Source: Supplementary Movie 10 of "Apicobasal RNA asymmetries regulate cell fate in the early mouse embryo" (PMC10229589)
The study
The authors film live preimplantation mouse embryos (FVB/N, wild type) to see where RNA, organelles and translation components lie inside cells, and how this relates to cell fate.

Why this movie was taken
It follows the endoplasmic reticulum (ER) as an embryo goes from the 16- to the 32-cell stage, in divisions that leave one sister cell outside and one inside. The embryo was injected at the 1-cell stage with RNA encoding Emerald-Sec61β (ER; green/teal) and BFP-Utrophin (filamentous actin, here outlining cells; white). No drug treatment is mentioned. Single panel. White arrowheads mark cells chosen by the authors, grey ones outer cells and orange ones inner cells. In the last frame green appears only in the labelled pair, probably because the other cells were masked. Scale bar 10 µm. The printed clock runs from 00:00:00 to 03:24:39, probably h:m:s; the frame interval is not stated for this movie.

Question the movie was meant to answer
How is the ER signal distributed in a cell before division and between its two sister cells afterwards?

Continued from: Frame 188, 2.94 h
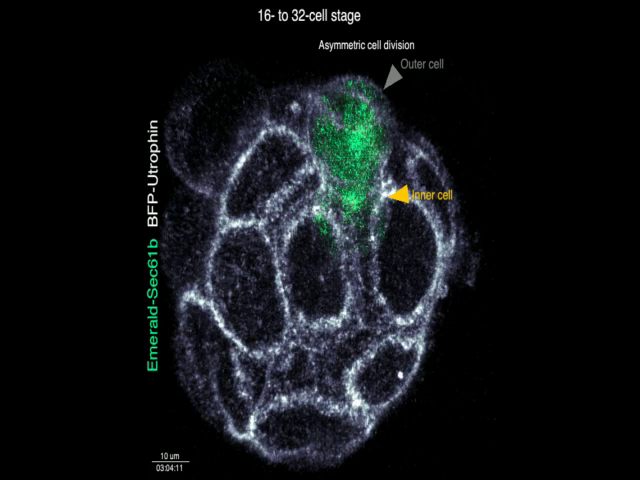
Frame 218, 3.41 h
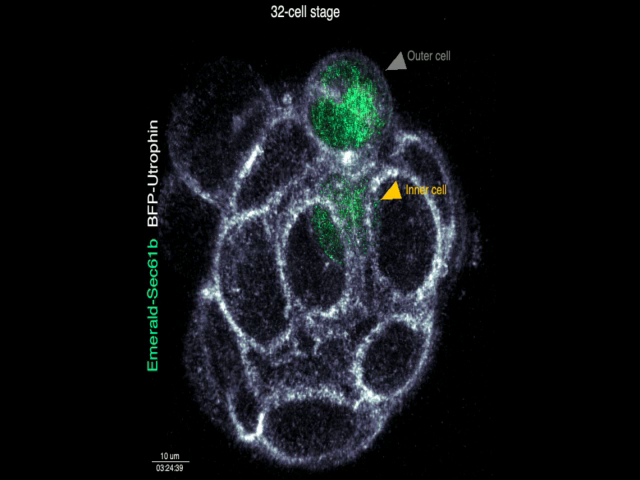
The cell has separated into an outer and an inner daughter, and the outer one has kept most of the ER. Over about 20 minutes on the printed clock, the waist closed: a gap now divides the two Sec61β territories, with a bright actin focus in it, probably the remains of the contractile ring. The outer daughter has rounded into a near-sphere, and its central ER column has become a dense mass along one flank. Dimmer pockets beside it may be where chromatin excludes membrane.

The inner daughter's small cluster has spread into sparse ER between its deeper neighbours. One lobe overlies a neighbour's outline, so this daughter probably extends through other depths. The outer daughter holds roughly 70–80% of the displayed Sec61β signal, and its mean is about twice the inner one's, depending on where faint edges are drawn. The inner ER is thus dimmer as well as less extensive, which weakens my equal-concentration alternative, though depth could dim it somewhat. If the lobe includes a neighbour's ER, the true imbalance is larger.

The rounded outer cell, actin focus and flank mass are those of the second pair just after division, so this confirms that one division and adds no second example. Whether this asymmetry influences fate is not tested here.

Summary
The ER is a continuous membrane network that includes the nuclear envelope, and in this embryo some outer cells reorganised it around division. At the start (00:00), several cells carried Sec61β nuclear rings and shared no common ER polarity. By 01:42 one outer cell had bulged into a dome without a ring, its ER a crescent toward the contact-free surface; about 20 minutes later this had condensed into a band. The cell probably divided by about 02:23, though no furrow was captured.

A second outer cell then rounded, tapered inward and split between about 02:44 and 03:04, leaving dense ER outside and sparse ER inside. By 03:45 both outer daughters had nuclear rings and looser ER, so the crowding was transient. The central cell's ring faded and was gone from view by 04:26, while its bright-ringed neighbour kept a complete ring until 03:45 and then held a dense ER patch instead; depth shifts leave both uncertain. The masked sequence (02:03–03:24) replays the second division, its clock one time point, about 20 minutes, ahead of the first showing.

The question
The movie answers partly. Before division, one outer cell clearly enriched ER apically (0.39 and 0.49 h) and the second did so more loosely (0.68 h). The masked replay shows the second cell's ER widespread (2.28 h), then shifted inward around a probable nucleus (2.66 h), then biased outward as it rounded (2.75 h), so this enrichment arose within about 20 minutes. After division, the second pair shared ER unequally (1.15, 2.94 and 3.41 h), with roughly 70–80% of the masked signal in the outer sister at 3.41 h. The first pair is inconclusive because its lineage was unclear. The limits are one convincing division, shown twice; displayed signal in place of calibrated volumes; and a masked inner lobe overlying a neighbour's outline, which may include that neighbour's ER. Effects on fate were not tested.

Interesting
First, the ER pool changed position during division: apical crescent and band in the first cell, central column then flank mass in the second. It may follow the spindle or a changing cortical anchor instead of a fixed apical one. In fly neuroblasts, ER is shared unequally by spindle poles with unequal astral microtubules (PMC4554919), which makes microtubules a good candidate. The shifts are fairly clear; the cause here is a guess. Imaging microtubules and chromosomes with ER in 3D, and brief microtubule or actin disruption, would test it.

Second, the lowest outer cell kept clumped ER without a clear nuclear ring from 00:00 to 05:07, yet no division was seen. ER clustering may therefore not require mitosis, or the nucleus lay out of plane. I have low confidence; a chromatin marker and full stacks would settle it.

Third, the inner daughter's small ER cluster near the waist dispersed as the pair separated, while a bright actin focus remained between them. ER might still exchange through the bridge, altering the final shares. This is speculative; photoactivating ER in one sister would test it.

